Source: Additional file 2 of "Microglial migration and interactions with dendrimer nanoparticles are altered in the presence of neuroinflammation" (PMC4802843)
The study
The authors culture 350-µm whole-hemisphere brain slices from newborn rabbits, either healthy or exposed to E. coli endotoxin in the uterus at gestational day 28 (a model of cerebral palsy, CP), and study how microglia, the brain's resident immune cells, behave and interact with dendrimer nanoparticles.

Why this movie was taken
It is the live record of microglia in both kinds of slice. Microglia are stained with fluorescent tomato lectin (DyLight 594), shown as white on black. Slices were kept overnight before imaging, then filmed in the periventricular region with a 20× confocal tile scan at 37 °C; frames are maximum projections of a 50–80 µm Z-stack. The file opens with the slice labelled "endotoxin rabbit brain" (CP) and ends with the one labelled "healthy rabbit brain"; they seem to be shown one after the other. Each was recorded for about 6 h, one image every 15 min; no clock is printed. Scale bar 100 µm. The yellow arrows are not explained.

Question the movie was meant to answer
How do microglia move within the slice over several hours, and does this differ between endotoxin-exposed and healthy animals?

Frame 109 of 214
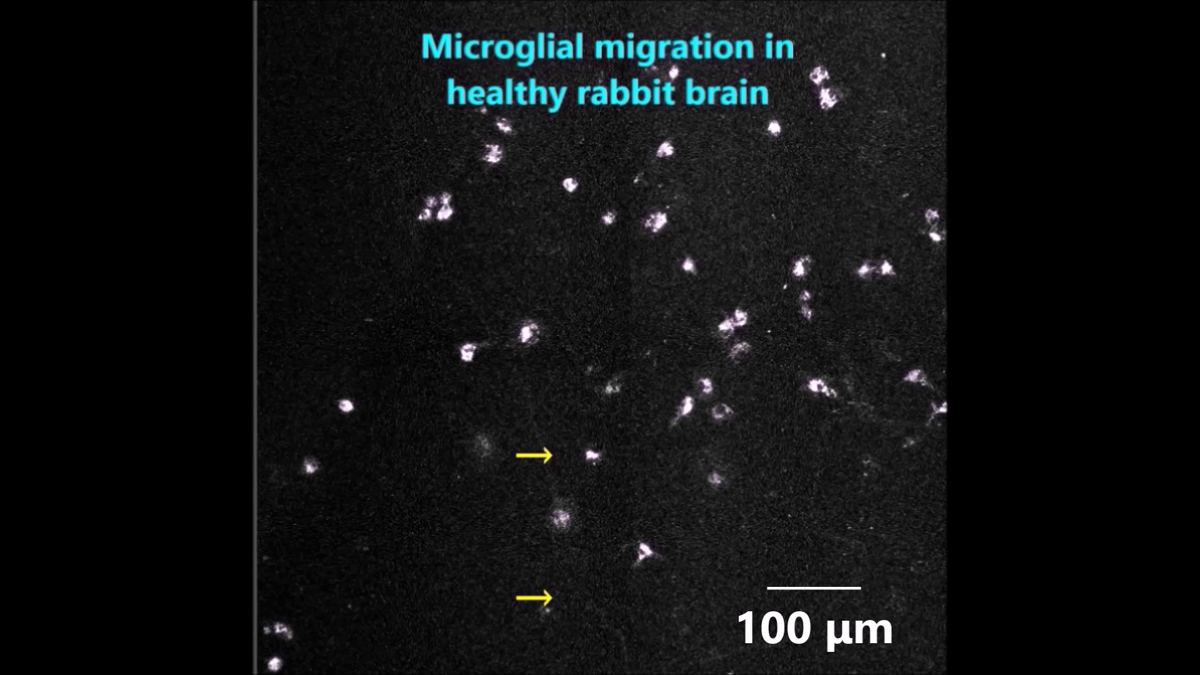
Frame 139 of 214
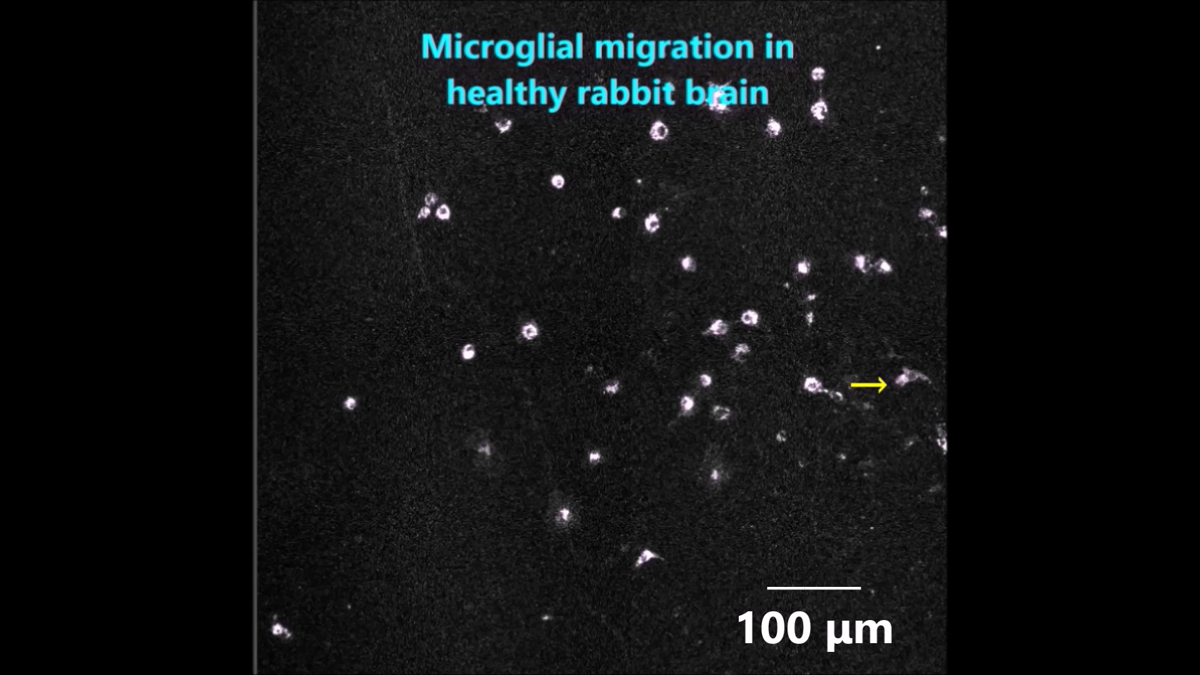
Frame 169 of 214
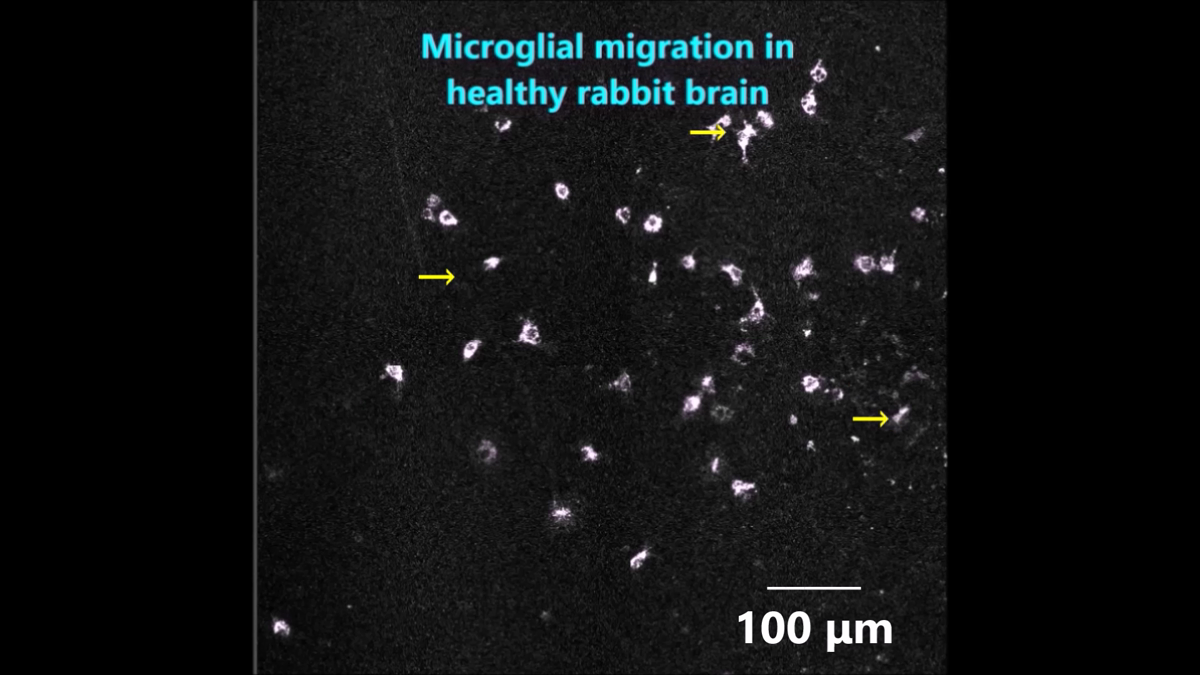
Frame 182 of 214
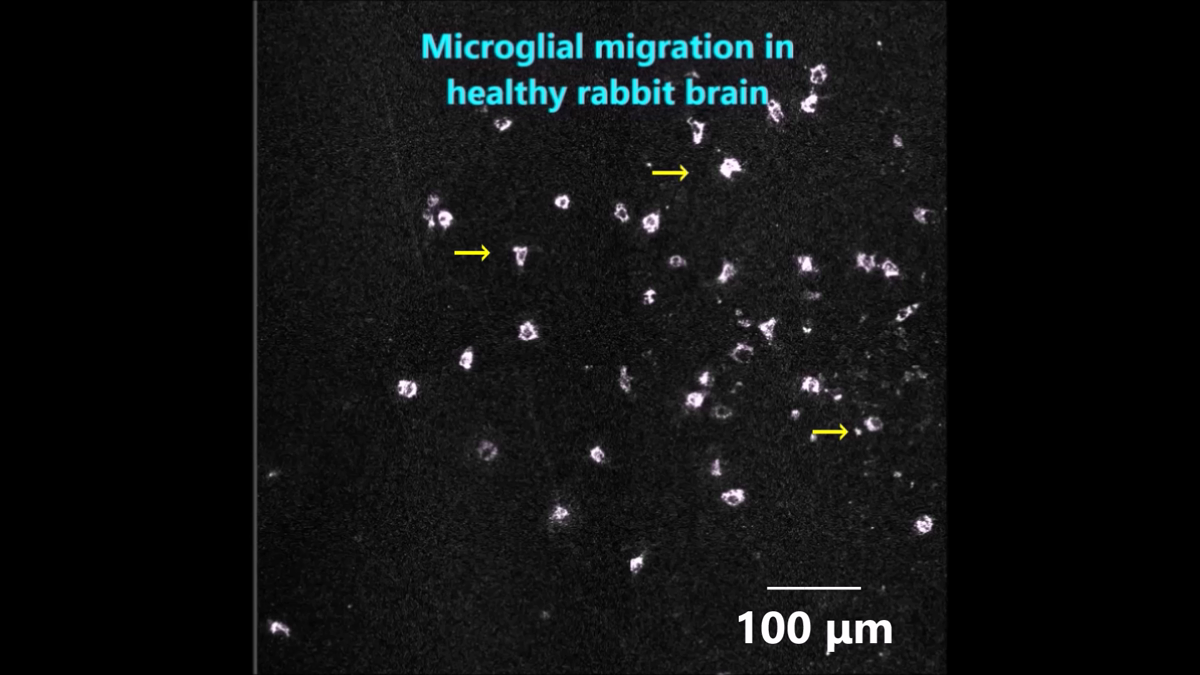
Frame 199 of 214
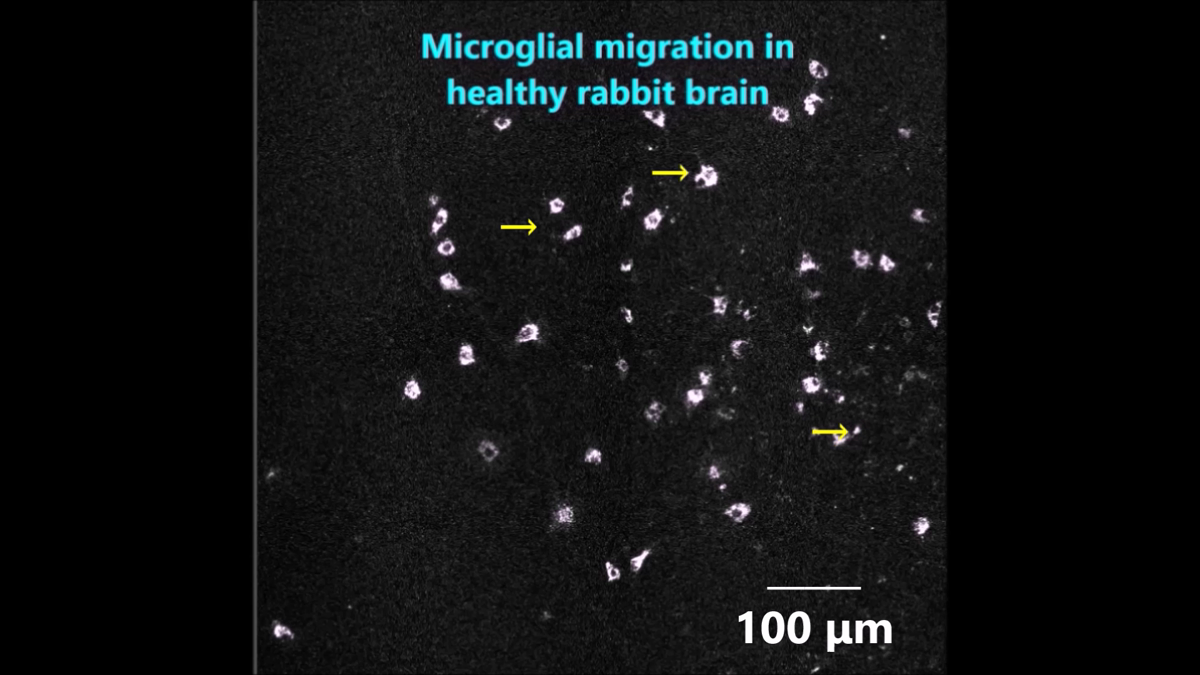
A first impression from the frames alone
Healthy microglia switch from quiet to motile after about 2.5 h; exposed microglia do not. In the frames, healthy cells mostly reshape in place for the first 2 h or so. Then cells in the top cluster, at the far left, in the centre and at the right start to elongate and translocate within a short window, while exposed cells show no similar field-wide rise. Inference: the endotoxin difference may lie in a delayed ability to mobilise after slicing, imaging or damage, rather than in baseline speed. The near-common onset suggests a shared trigger, such as warming, medium change, light or a diffusible damage signal.

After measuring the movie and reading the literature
Healthy-slice microglia pause; both slices then speed up
In the one healthy rabbit brain slice shown, the brain's immune cells nearly stop for about an hour and then move more, but long-tracked cells in the one inflamed slice also speed up by about the same amount over the recording, so the real contrast is the pause, whose cause is unknown and which begins at an irregular place in the movie.

Microglia in a handled brain slice are expected to change behaviour over hours. The proposal was that healthy cells switch from quiet to motile after about 2.5 h and endotoxin-exposed cells do not. The second half fails. Among long-lived, cell-sized tracks, 26 of 34 exposed cells are faster after 3 h than in the first 1.25 h, against 19 of 29 healthy cells, and the two mean rises are equal (difference -0.02 um per step, interval -1.14 to 1.12). Exposed cells also share a common time profile. More slices, acquisition times and blocking experiments are needed, and none is available.

What is real in the pixels is a lull. In the healthy slice, mean movement falls from 2-3 um to about 1 um per step at 1.25-2.25 h, then climbs to 3.3-4.9 um. Of 29 cell-sized tracks, 23 slow into the lull and 24 speed up after it. It is seen in each half of the field, in image correlation and in the jitter of 17 non-migrating cells. The tracker recovered synthetic movement in the lull. The exposed slice has no lull, and this is the one clear contrast between the slices.

Evidence for a larger healthy rise is mixed. Mean 1-h displacement and image change grow more in the healthy half, and my long-track filter may lose fast cells. But the median healthy displacement only returns to its first-hour value, and late median speeds match. Onset is loose: 5 of 29 movers start within 0.5 h, 10 at 2.25-2.75 h, the rest up to 4.5 h, without a spatial gradient.

The cause is untested. A lull that includes stationary cells suggests a general brake or a sampling fault more than a migration programme. It begins exactly at an image shown for one video frame, as the left background brightens, although recovery is gradual and the image count is as expected. Small puncta accumulate later, so the healthy slice was changing physically. A shared medium or warming trigger fits poorly with paired imaging, though these slices may not be a pair.

The paper averages MSD over time and gives trajectories without a clock, and says healthy microglia become motile within hours of slicing. Mouse slices show soma translocation over hours after cutting. The rise is thus a known kind of response; only the unexplained lull, in one slice, is additional. Speed against clock time in the authors' three slices per group would settle it.

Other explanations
1) As proposed: delayed mobilisation that endotoxin-exposed cells lack. For: healthy mean 1-h displacement and fast fraction rise more, image correlation falls more, and long-track filtering can hide fast cells. Against: 26 of 34 exposed cells also rise, equal size of rise, equal late median speed, n=1 slice each. About 12%.
2) Uneven sampling or editing makes the dip. For: it starts exactly at the one-frame image 126, background changes near it, and all cells including still ones are affected, as a shorter interval would give. Against: 24 images in both halves as expected; recovery is gradual over about 1 h; the image is distinct. About 20%.
3) Focus, projection or tracking error. For: puncta increase, left background brightens, one haloed cell sharpens to a ring, some tracks were puncta (7 healthy, 6 endotoxin). Against: the dip survives puncta removal, still cells keep intensity and sharpness within about 10%, control cells recovered. About 8%.
4) Signal spreading from one point. Against: no onset gradient in x or y among 26 cells (rho -0.08, -0.13). About 5%; a sudden global release is not excluded.

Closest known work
PMC4802843 (source, opened): same movie and group difference; a motile switch within hours in general terms. Left as new: the lull in one healthy slice and the similar rise in the endotoxin slice. PMC11208608 (opened at matching passages), nearest outside the source: in fresh mouse slices microglial somata translocate over 5-6 h after cutting, CX3CR1-dependent, and secondary mechanical injury evokes ATP release hours later; differs in species, age, overnight culture, no endotoxin, and no pause reported in the passages read. PMC11604457 (opened at matching passages): mouse-slice microglia change after 4 h, process speed falls; processes, not somata. PMC10614263 (opened at matching passages): same rabbit model, process dynamics only. PMC3398896, PMC13365027 (search abstracts only): mobile microglia in slices under other triggers.

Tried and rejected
Global drift (at most 0.8 px per step). Frame 126 as a simple blend. A few fast cells making the rise (without the 5 fastest, 1.68 to 2.27). Puncta making the dip (removed, dip stays). Low tracker sensitivity (10 control cells recovered). An onset wave (no gradient). "Exposed cells do not rise" (rejected). First tracking run masked the wrong place for the scale bar and is not used. Corrected on recheck: my earlier count of 12 onsets at 2.25-2.75 h is 10, and 5 early movers had been left out.

